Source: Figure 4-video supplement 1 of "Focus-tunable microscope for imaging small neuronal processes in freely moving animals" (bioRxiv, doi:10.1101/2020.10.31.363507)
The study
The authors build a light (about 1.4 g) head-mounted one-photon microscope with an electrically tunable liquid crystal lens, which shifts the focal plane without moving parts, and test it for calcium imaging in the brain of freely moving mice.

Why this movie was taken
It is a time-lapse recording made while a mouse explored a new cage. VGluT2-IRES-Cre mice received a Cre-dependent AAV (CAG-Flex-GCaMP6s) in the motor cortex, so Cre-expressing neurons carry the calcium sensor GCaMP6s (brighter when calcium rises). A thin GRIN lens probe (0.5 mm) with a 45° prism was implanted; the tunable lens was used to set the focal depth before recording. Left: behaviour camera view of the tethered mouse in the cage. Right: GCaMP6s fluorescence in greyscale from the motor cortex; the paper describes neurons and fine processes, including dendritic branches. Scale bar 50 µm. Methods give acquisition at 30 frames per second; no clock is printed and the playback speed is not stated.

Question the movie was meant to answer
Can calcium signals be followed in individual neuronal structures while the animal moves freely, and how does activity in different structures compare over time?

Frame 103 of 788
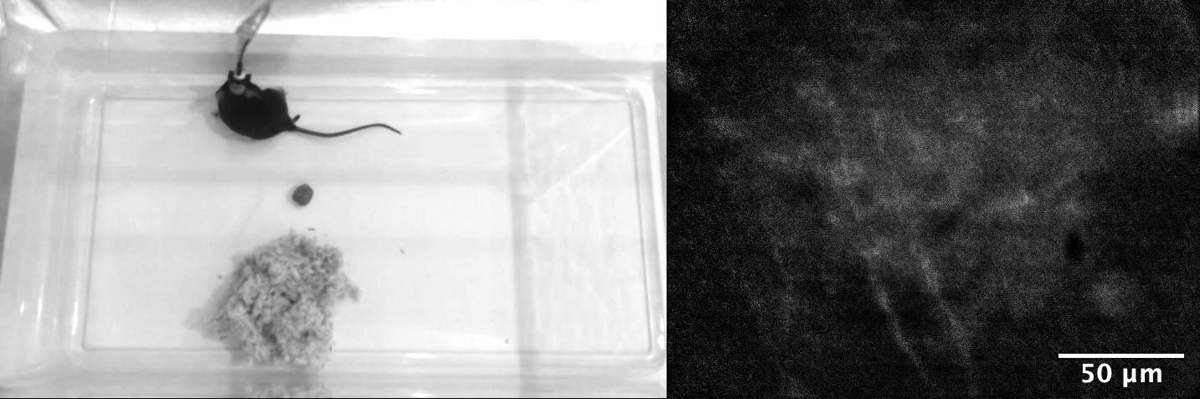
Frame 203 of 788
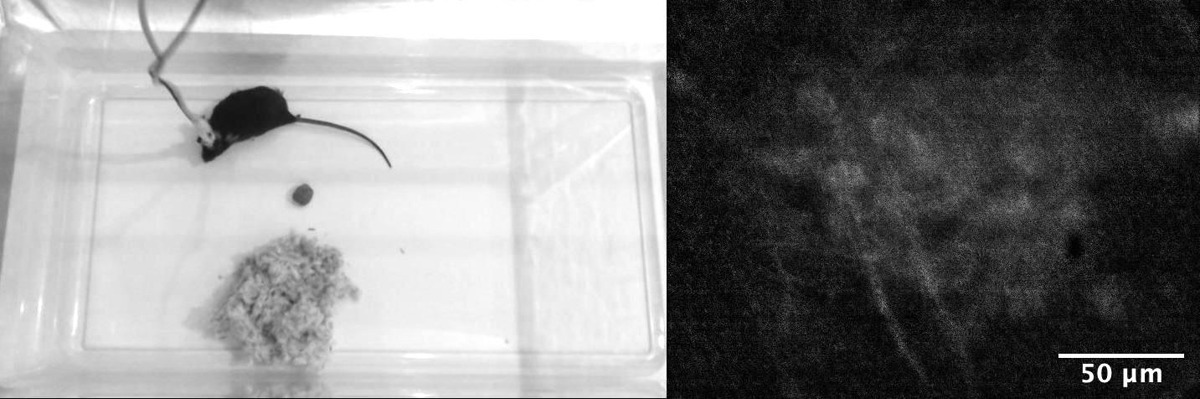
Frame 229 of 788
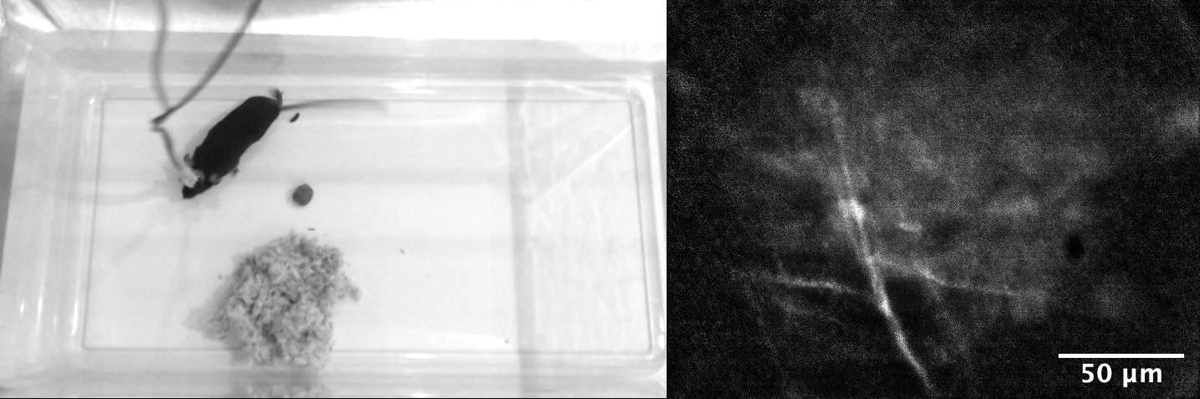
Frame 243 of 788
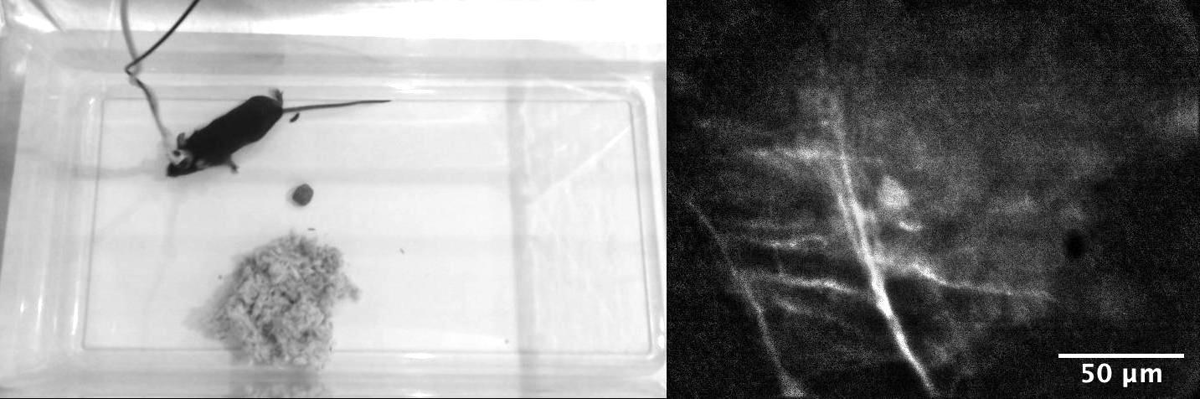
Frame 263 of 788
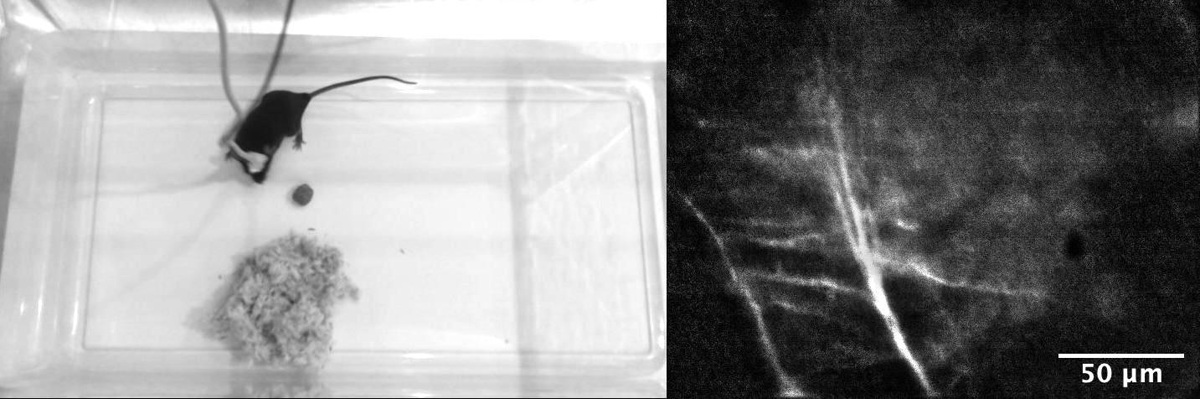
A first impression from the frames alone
Two dendritic groups favour opposite head directions: crossing group with the head to the left, oblique pair with the head to the right. Seen: the crossing group's four transients (around 35, 371, 653, 709) come with the head bent to the mouse's left (23-45, 382, 707) or with the mouse extended just after a left swing (652). The oblique pair's three transients (125-135, 303-315, 472-475) all come with the head to its right (toward the wall at 113-135, along the nest edge at 313 and 472). The notes describe these pairings one at a time and never set the two groups against each other. Posture alone is not sufficient: the head is right at 90-113 and 539 without a bright pair, and strongly left at 405 and 697 with only a weak crossing process. That weakens a pure posture-to-focus explanation. Known: motor cortex neurons can be tuned to movement or posture direction. Inference: the groups may belong to neurons with opposite turn preference. Seven events in one short movie cannot establish tuning, and head tilt or tether pull could still select focal planes.

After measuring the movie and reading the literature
Two dendrite groups fire during different head bends
In one 26-second recording from a mouse's motor cortex, one set of nerve-cell branches lit up with the head clearly bent left in 4 of 5 events and another with it bent right in 2 of 3 (one event in each set came with the head almost straight), but most left bends brought no response or only one in a few, so this is not shown to be direction tuning.

Two tests that would settle this, many repeated turns and a calcium-independent channel, cannot be run on this 26-second movie, and one comparison goes against the claim: the strongest left bend of the movie, frames 177-217 at up to 66 degrees, brings no response from the group said to prefer left.

What is seen is narrower. Two groups of neurites brighten as separate units: parts within a group rise together (r 0.74-0.90 and 0.76) and the groups do not covary. Difference images redraw the same shapes at each event. Rises take 0.2-0.6 s with slower decay, as calcium signals do.

I marked head and body in 65 frames, not blind. Of five crossing onsets, four came with the head clearly left (41-54 degrees) and one almost straight; the first two share one bout. Of three oblique onsets, two came clearly right (34 and 39 degrees) and one almost straight (11). None was on the opposite side. The mean difference, 68 degrees, exceeded every circular shift. A cruder automatic tracker gave the same signs but 40 degrees. Yet only 3 of 5 to 3 of 7 left bouts, depending on threshold, held a crossing onset; whole-trace correlations for each group alone are marginal (p 0.08, 0.055); the rise of the difference trace did not follow angle (p 0.52). The angle gives about 16 independent samples, and the groups were picked after looking.

Optics is an unlikely but not excluded cause. At tested onsets a fixed dark spot stays put and equally sharp, and signals rise and fade within held postures. Over whole traces, however, its position and contrast covary with the signals, and correcting for them cuts the oblique group's correlation with angle from -0.38 to -0.25; the crossing group's rises from 0.43 to 0.52.

Cause is untested. Head bend is mixed with wall rearing, nest contact, body extension and tether side. Turn speed shows no relation and cage direction separates the groups less well.

The paper plots the crossing group (Fig 4B-D, ROIs 18-19), appears to put no ROI on the oblique pair, and never relates this movie to behaviour. It reports head-movement correlations in another field (Fig 5I-J). Side-tuned head posture in motor cortex is known in rats (PMC10319800).

Verdict: a real contrast within eight onsets of one movie, with plain exceptions, of a known kind. Opposite tuning stays a weak hypothesis.

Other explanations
1. Chance pairing, chosen after viewing many structures: about 35-40%. For: ~16 independent samples, few bouts. In a 16-component decomposition only 2 components related to angle, one loading on the crossing group (rise p 0.03) and one sharing signal with the oblique group (p < 0.01); 14 did not. Against: no shift matched the difference with either tracker.
2. Focus, tilt or tether pull: about 10%. For: a fixed dark spot does covary with the signals over whole traces: contrast r -0.27 with crossing and +0.29 with oblique, y +0.40 with crossing, x -0.34 with oblique (only the last beats shifts, p < 0.01); landmark terms explain 20-23% of each trace, and removing them weakens oblique versus angle from -0.38 to -0.25, though crossing goes from 0.43 to 0.52 and the difference from 0.51 to 0.48. A nearby static blob correlates 0.56 with crossing, perhaps spill-over light. Axial resolution is 15 um. Against: at each tested onset the spot's contrast changes by no more than 0.023 (mean 0.89) and position by under 0.75 px; signals rise and fade inside held postures: right from 73, oblique rises only at ~117; left 689-787, crossing fades by ~760.
3. Mixed variables (wall rearing, nest contact, body extension, tether side, forelimb use): about 35% as the real driver if a link exists; not separable. The three oblique events occur in different settings.
4. World-centred head direction: crossing 208-217, 334, 315, 10 degrees interleave with oblique 119, 236, 261; less good.
5. Turn velocity: no relation found.
(Shares overlap.)

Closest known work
Nearest: PMC10319800 (Mimica 2023, passages opened). Freely moving rats, Neuropixels: M1 neurons encode egocentric head posture, back movement and planar motion; Fig 2b describes L2/3 motor neurons tuned to left and right head roll relative to the trunk. Same: motor-cortex cells with side preference for head posture. Differs: rat, spikes, roll, long sessions with shuffles. Left as new, if true: yaw-like bend, mouse, dendrites of neighbouring groups in one field; not established here.
It cites Mimica 2018 (Science), cortical coding of 3D posture (not opened).
PMC6557893 (passages opened): mouse head-mounted imaging, premotor activity mainly contralateral to hindleg movement; cell bodies, another body part.
PMC6892611 (abstract only): mouse secondary motor cortex, contraversive eye movement.
PMC8970296 (abstract only): MINI2P imaging in freely moving mice, a method that could test this.

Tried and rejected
Turn velocity: no relation. World-centred head direction: angles interleave. Focus: onset landmarks stable, but whole-trace landmark correlations exist, so not fully rejected. Duplicated frames: none. Bout counts depend on the angle threshold, so I dropped an earlier 1-in-56 chance figure. Automatic tracker unreliable in rearing and around the implant; used only as a cross-check. A decomposition run failed on a software argument, rerun; components mix neighbouring structures. Frame 337 unmarked (head hidden). Left and right assume the camera view is not mirrored; the implanted hemisphere is not stated, so contralateral or ipsilateral cannot be assigned.

